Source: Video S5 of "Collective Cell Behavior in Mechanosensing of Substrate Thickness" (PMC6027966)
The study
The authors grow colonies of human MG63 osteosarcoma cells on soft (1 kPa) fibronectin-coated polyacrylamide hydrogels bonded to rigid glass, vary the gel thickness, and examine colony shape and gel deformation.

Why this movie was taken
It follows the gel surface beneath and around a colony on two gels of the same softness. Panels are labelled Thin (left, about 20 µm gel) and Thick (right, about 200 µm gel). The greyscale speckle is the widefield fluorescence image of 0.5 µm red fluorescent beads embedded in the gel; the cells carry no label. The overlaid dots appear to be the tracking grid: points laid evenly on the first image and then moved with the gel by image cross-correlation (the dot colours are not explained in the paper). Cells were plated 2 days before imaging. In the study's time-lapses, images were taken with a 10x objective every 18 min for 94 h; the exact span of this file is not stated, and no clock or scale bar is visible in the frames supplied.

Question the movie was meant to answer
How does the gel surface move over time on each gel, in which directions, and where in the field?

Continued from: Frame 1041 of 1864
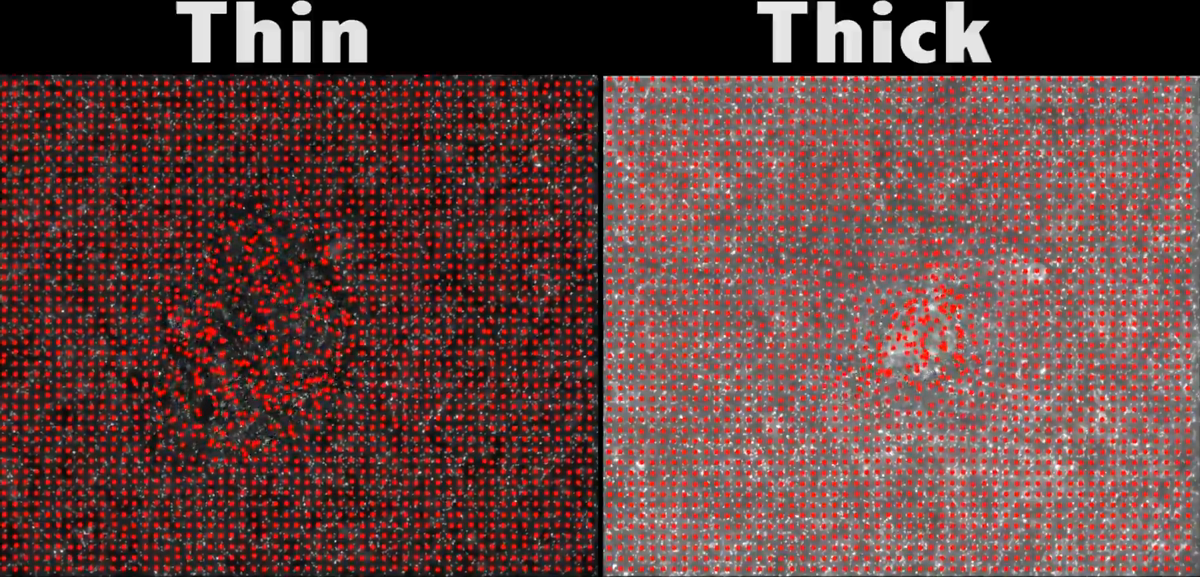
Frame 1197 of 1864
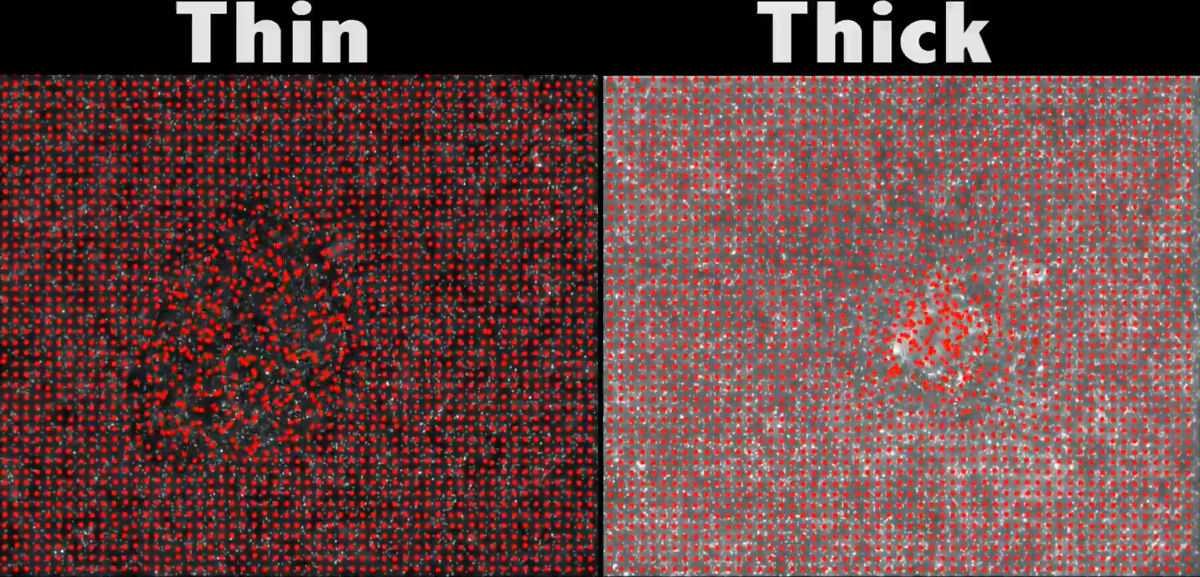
The cells on the thick gel are now contracting the surface much more strongly and from more directions. The area moved by more than about 3 µm grows by some 40%, to about 70,000 µm², and the area moved by more than about 13 µm more than triples. Rows above, beside and below the core all shift toward it together, out to about 160 to 170 µm, so neighbouring gel is clearly being drawn inward. From about the middle of the interval the scattered core rounds up and its upper extension shrinks. Cells may have rounded into a more compact, harder-pulling group or rebalanced their adhesions; growth in cell number would also add force. The longer pulling axis I proposed last time did not last.

On the thin gel, the cells load more ground along the lobe's outer margin and the former bay. A gap among points opens early at that margin and persists, while the older gap inside the lobe later fills, which could reflect traction moving outward with an advancing edge or only changed tracking. The lattice beyond still turns regular almost at once, so the contrast in strain falloff strengthens, though force remains unknown. This would take about 8 h if the file spans 94 h.

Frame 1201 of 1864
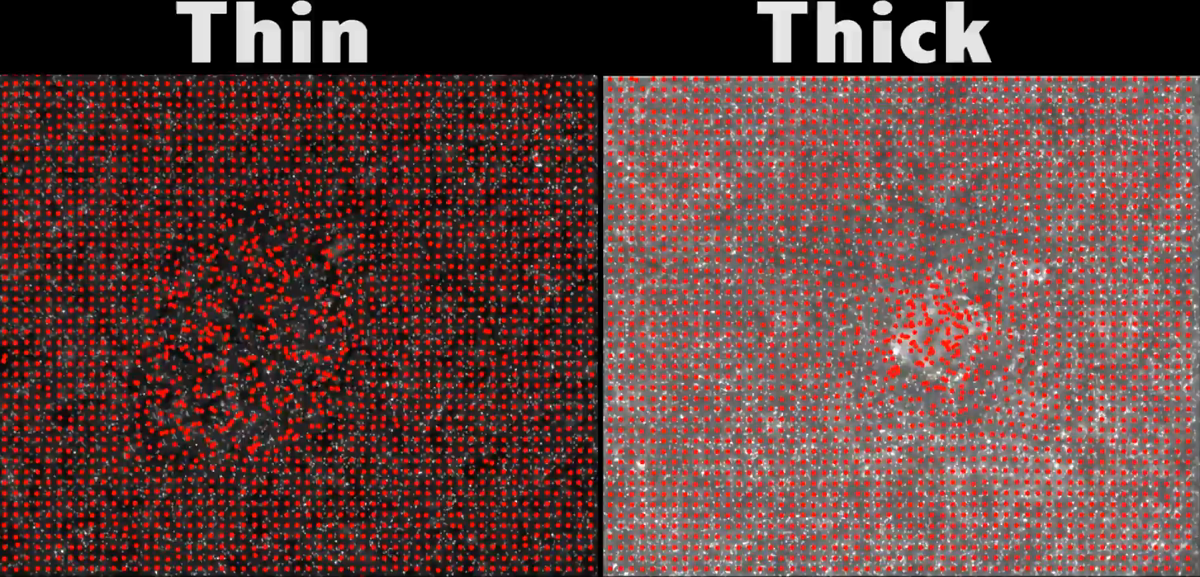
The cells on both gels keep the same overall load over this short interval, probably about one 18 min imaging step if the file spans 94 h. That suggests the thin-gel expansion and the strong thick-gel contraction described last time are configurations the cells can hold, rather than momentary contractions.

On the thin gel, the strained patch keeps its outline and the sparse rim below the hazy spot remains, while interior points form new pairs and short chains in unrelated directions. Adhesion turnover could shift traction locally, but adjoining gel should move together, so most of this is probably tracking failure. The lattice just outside stays regular.

On the thick gel, the surrounding rows keep their inward curve, so the cells' pull on the wider gel has probably changed little. The bright cluster shows more clearly at its margins, but the whole picture sharpens at this step because of video compression, so this is not evidence of reshaping or a focus change.

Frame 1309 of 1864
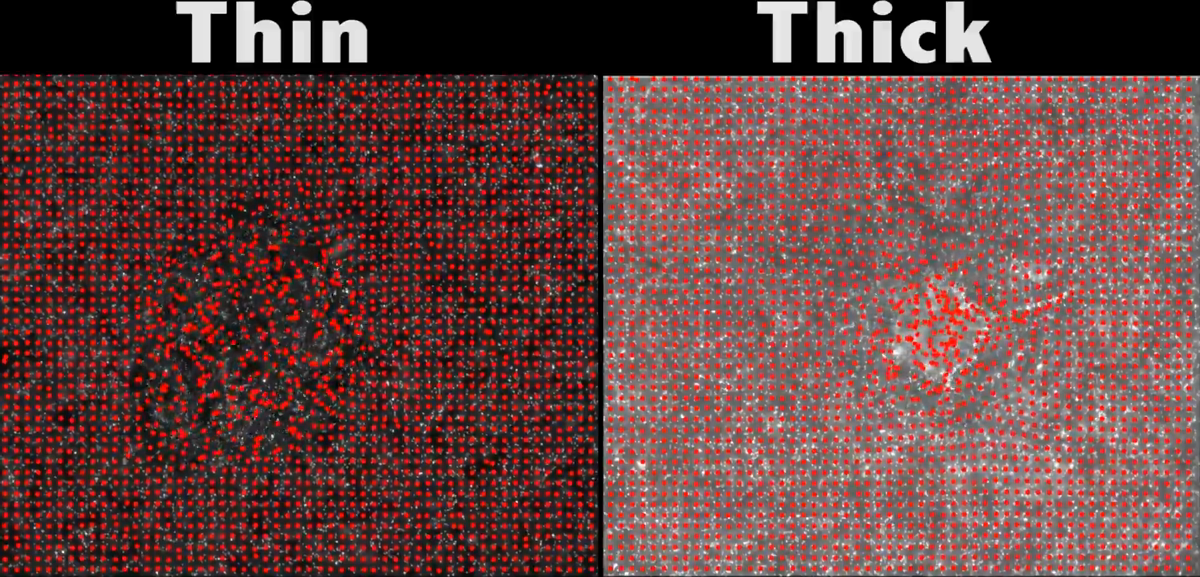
The cells on the thick gel have probably compressed the surface enough to fold it along one line. A straight file of closely spaced points appears outside the core, on the flank nearest the neighbouring bright spot, within the first third of the interval, then persists. It lies on a bright line of beads, so the gathering is real and not just a tracking slip, and bead images of the same field without the points show the line too. Soft solids compressed strongly along their surface can form sharp creases (PMC5799209). A companion phase-contrast movie shows no cell extension along the line, so an anchored protrusion is less likely. Meanwhile the inward-moving area around the core keeps growing, to about 80,000 µm², so the line adds to a strengthening pull from all sides.

On the thin gel, the cells load slightly more ground. Gaps among points become clearer in the lobe from mid-interval, and another opens beside the hazy spot at the end, perhaps as traction shifts toward these margins. Most interior shuffling remains untrustworthy, and strain stays confined. This would take about 5 h if the file spans 94 h.

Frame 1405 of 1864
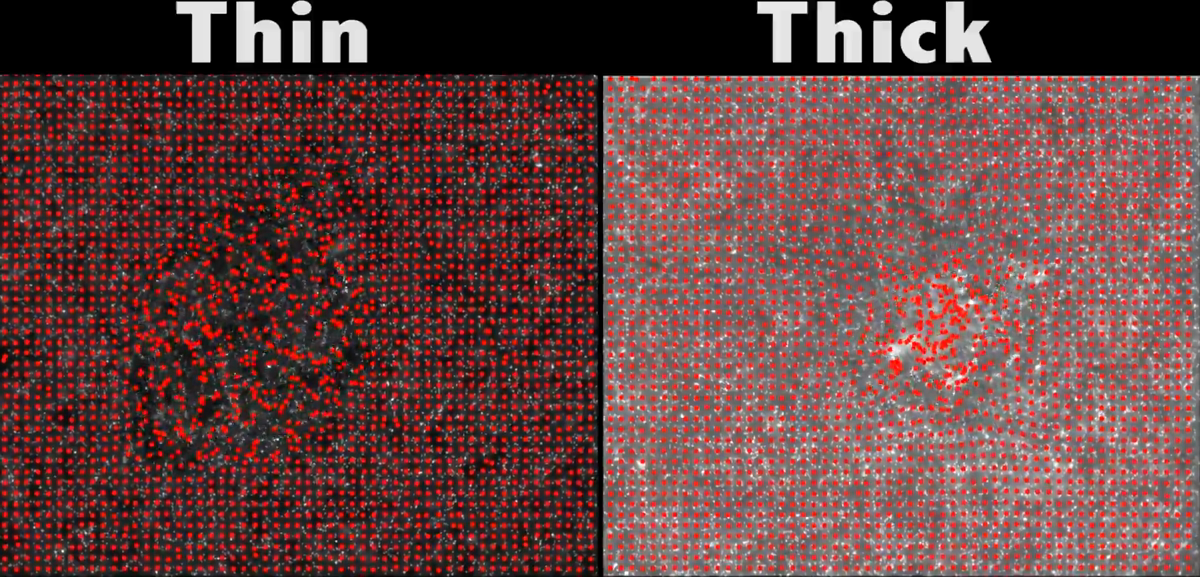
The cells on the thin gel are now loading ground beyond the hazy spot, probably because one or more have spread or crawled out at that end of the group. The gap among points beside the spot fills by about mid-interval. Points just outside then scatter progressively farther from the group. A companion phase-contrast movie of the field shows a cell protruding there. Because the older area stays distorted, this is another stepwise extension rather than movement of the whole group. The lattice just past the new front remains regular, so strain is still confined.

On the thick gel, the narrow line is lost within the first third of the interval, and its points space out again. The fold probably flattened; the cells did not relax, because gel on every side keeps moving inward and the strained area grows to about 90,000 µm². Later, points gather on the bright cluster's brightest spot, opposite the lost file, perhaps as traction shifts there or because a bright feature captures the tracker. Rows above and beside the core bend further inward, so the broader pull did not depend on that line. This would take about 5 h if the file spans 94 h.

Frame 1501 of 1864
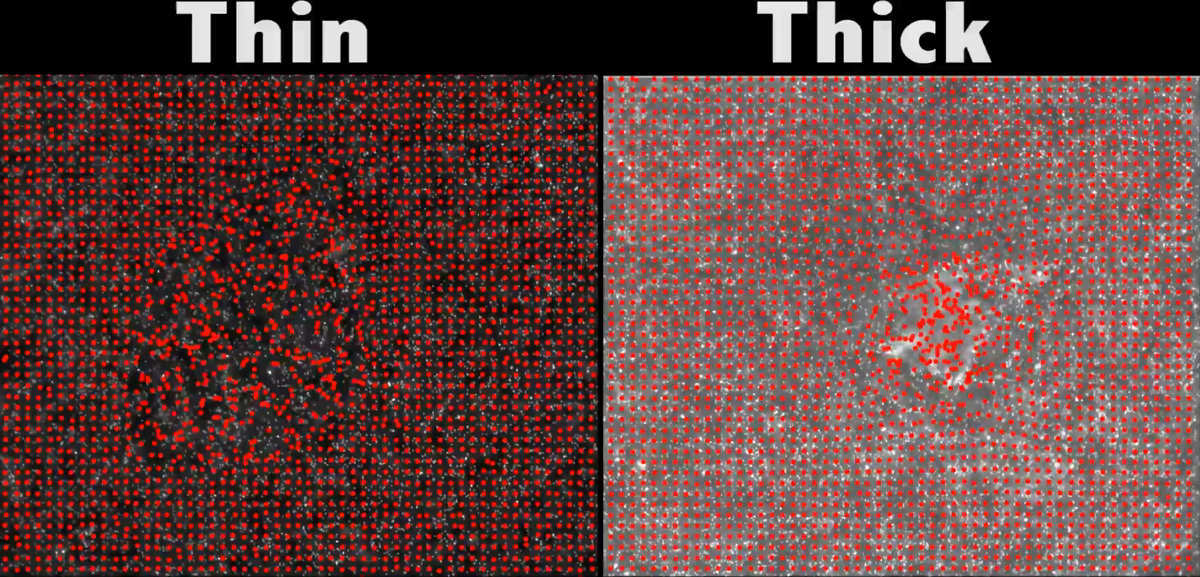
The cells on the thick gel keep pulling on the wider surface, and slightly more of it moves inward, especially near the neighbouring bright spot, but any local pull at the bright cluster's brightest spot does not last. The points gathered there hold until about mid-interval, then disperse, leaving the spot bare and dimmer while others crowd the middle of the core. Adhesions may have released there as contraction became more central, but a bright feature can also capture the tracker, so my earlier suggestion that traction shifted there is now weaker. Rows above and beside the core still bend inward over many spacings, so the broader load outlasts these local changes.

On the thin gel, the cells hold the ground gained beyond the hazy spot, and scatter probably extends slightly along the neighbouring shoulder, consistent with modest spreading after the extension. Points partly refill the lobe's gaps, which may be no more than changed tracking. The lattice outside stays regular, so strain remains confined. This would take about 5 h if the file spans 94 h.

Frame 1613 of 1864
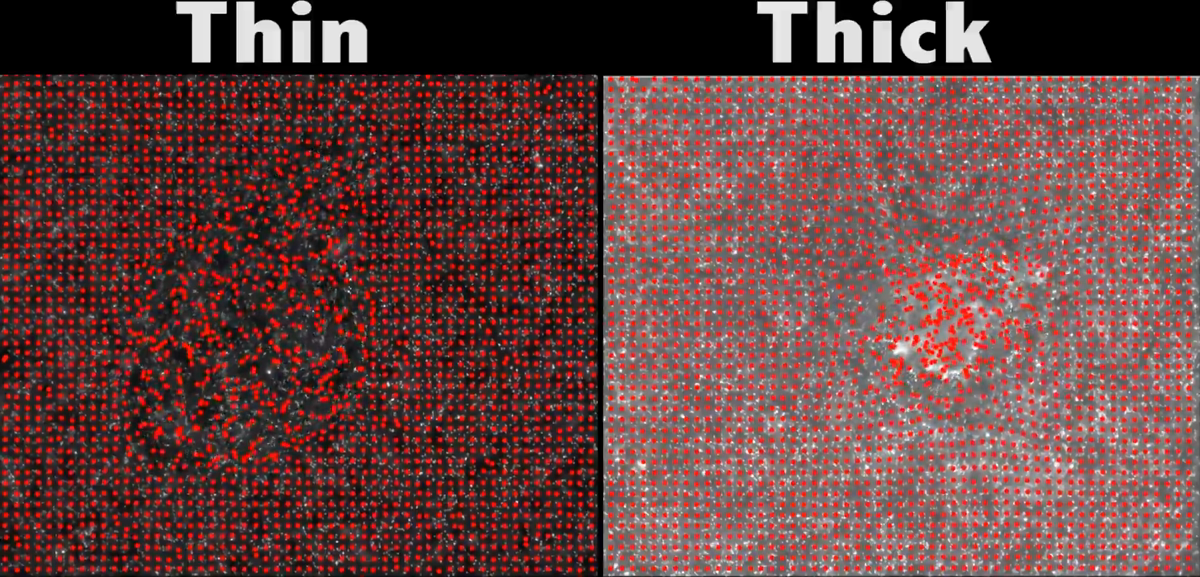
The cells on the thick gel are strengthening their pull from all sides, most plainly above the bright cluster. Rows there dip more clearly toward the core, mostly in the second half of the interval, and the bend includes rows farther out, to about 210 µm. Neighbouring points shift together, as an elastic sheet should when actomyosin draws it inward through adhesions. The strongly displaced area, moved by more than about 13 µm, grows by about a third. The points crowding the core spread toward its upper margin, so the more central contraction I suggested last time was not sustained, though tracking in the core remains unreliable. The brightest spot becomes compact again without recapturing many points.

On the thin gel, the cells keep the ground beyond the hazy spot and load a little more along its shoulders. Bunched points at that end disperse by mid-interval, leaving the rim broadly scattered, so that crowding was not sustained inward hauling. The lattice soon becomes regular outside, so strain stays almost entirely within the patch. Counting every point moved by more than about 3 µm, the thin-gel cells disturb less surface than those on the thick gel (about 84,000 against 110,000 µm²), although the jumbled patch on the thin gel looks larger. This would take about 6 h if the file spans 94 h.

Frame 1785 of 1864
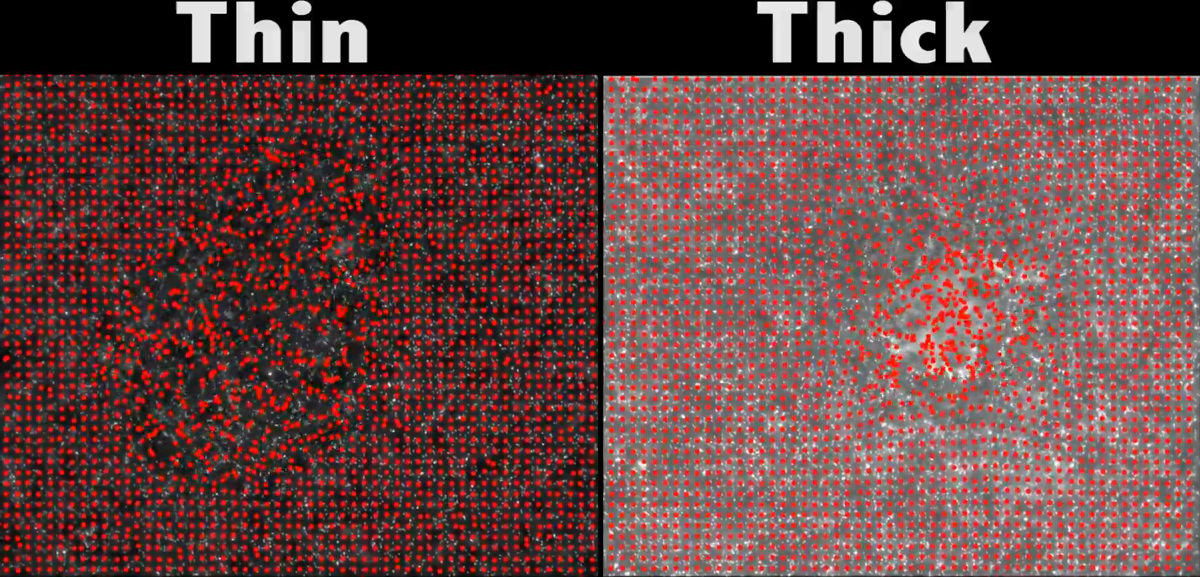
The cells on the thin gel are now loading new ground along the flank facing away from the hazy spot, around the former bay and lobe. From about mid-interval, the once-regular points there scatter a few spacings outward, and the disturbance persists, fitting cells spreading or crawling outward; a companion phase-contrast movie of the field shows the sheet broadening there. On the opposite rim, below the hazy spot, a gap among points becomes clearer late, perhaps where traction increases locally. The older ground stays distorted, so the loaded area broadens rather than shifts. A short interior chain lasts through the second half, but one line could be gathered gel or a tracking trap. Strain still ends abruptly outside.

On the thick gel, the cells sustain and extend the stronger pull. The brightest spot breaks up and the core's disturbance widens toward that side, while gel on every side keeps moving inward and the strained area grows to about 127,000 µm². Points nearest the core scatter, which makes the rows above look less orderly, but rows farther out continue to shift toward it. This would take about 9 h if the file spans 94 h.

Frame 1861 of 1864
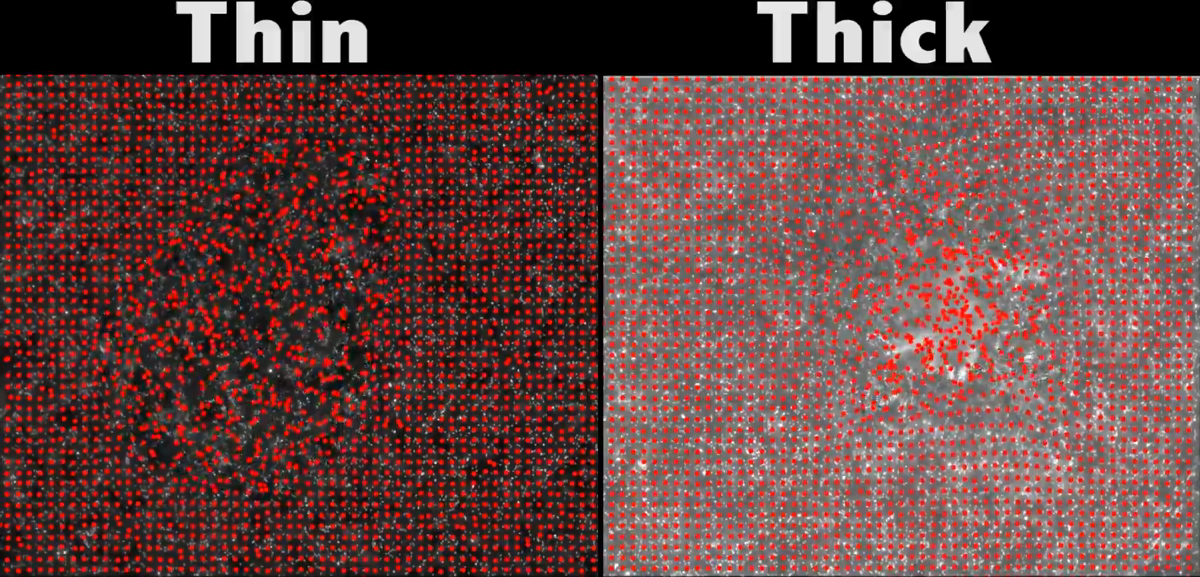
The cells on the thick gel are extending their pull into the ground above the bright cluster, where one or more have probably reached out. From about the first third of the interval, points there scatter progressively farther from the core, and the disturbance persists. Rows beyond it shift together toward the core, some about 250 µm from its centre, and gel on the opposite flank also moves inward. A companion phase-contrast movie shows a narrow extension pointing the same way, which would fit a pseudopod that anchors and pulls. A bright streak also sharpens on the core's flank, perhaps a crease in compressed gel.

On the thin gel, the cells hold their large loaded area, with at most slight growth at its margins. The gap among points in the lobe fills only at the end, and the interior chain disperses, so that chain was not sustained gathering. Strain still ends abruptly outside.

Over the movie, the thick gel comes to move inward over a wide area around a smaller core, as a distant glass base predicts, while the thin gel moves little beyond its patch. With one colony on each gel and no measured force, thickness is not proven as the cause. This interval would take about 4 h if the file spans 94 h.

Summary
MG63 cells grip fibronectin through integrins, and actomyosin tension passes through these adhesions into the gel. The cells are unlabelled, so in this movie only the beads report it. Companion phase-contrast movies of the same bead fields run from 0 to 94 h, and the bead images follow the same course, which supports a 94 h span here. Distances use their scale bar.

On the thin gel, the cells disturb a roundish patch by about 7 h (frame 149), still compact at 30 h (frame 597). It then grows stepwise: a lobe and an opposite arm by 45 h (frame 901), a filled bay by about 52 h, and ground beyond the hazy spot by 71 h (frame 1405). The companion movie shows why: a small clump of cells multiplies and spreads into a flat sheet that covers the patch. The lattice outside stays nearly regular, as expected if nearby glass resists shear.

On the thick gel, the cells form a smaller, compact mound over the bead cluster, yet they draw in a growing area. It eases briefly around 35 to 42 h, rises sharply between about 52 and 60 h, and keeps growing to the end. Gel moved by more than about 3 µm covers some 140,000 µm² at 94 h, against about 105,000 µm² on the thin gel.

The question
On the thick gel, the surface moves inward, toward the core, from all sides. By the end it has moved about 8 µm at 155 µm from the core's centre and 4 µm at 190 µm, while 30 h in it had hardly moved at either distance. Neighbouring points move together, so outside the core these directions can be trusted. On the thin gel, displacement is almost confined beneath the cells; just beyond the patch the surface moves by less than about 1 µm with no consistent direction. Interior points there jump in unrelated directions, so inward pulling is plausible but not established.

The difference fits a stiff base resisting sideways movement of a thin layer, and stromal cells on polyacrylamide also displace thin gels less than thick ones (PMC11444768). However, there is one colony per gel, no force-free reference and no measured force. The thick-gel beads also appear beside a different phase image in another companion movie, so cell shapes matched to that field carry some doubt.

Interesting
1. The thick-gel core becomes brighter and blurred as it is pulled in (frames 1405, 1861), whereas the thin gel keeps its brightness beneath the cells; its darker look comes from the scattered overlay points. The study reports that beads sink out of focus beneath colonies on thick gels but not thin ones, so cells are probably compacting and depressing the thick surface. Confidence is moderate. Confocal stacks before and after removing the cells would test this.

2. The thin-gel patch advances in lobes and fills its bay, rather than growing evenly. The companion movie shows cells jutting out at the arm and beyond the hazy spot before neighbours fill in. I am confident of the pattern, but not of what smooths the edge. Tracking labelled nuclei and perturbing cadherins would separate migration, division and cohesion.

3. A narrow line of gathered beads appears beside the thick-gel core by about 62 h and is lost by about 68 h (frames 1241 to 1341). It is present in the bead images themselves, no cell extension lies along it, and inward movement does not recoil when it goes. A crease in compressed gel fits best (such folds are known in soft solids, PMC5799209). Confidence is moderate. Height imaging of the surface would decide.

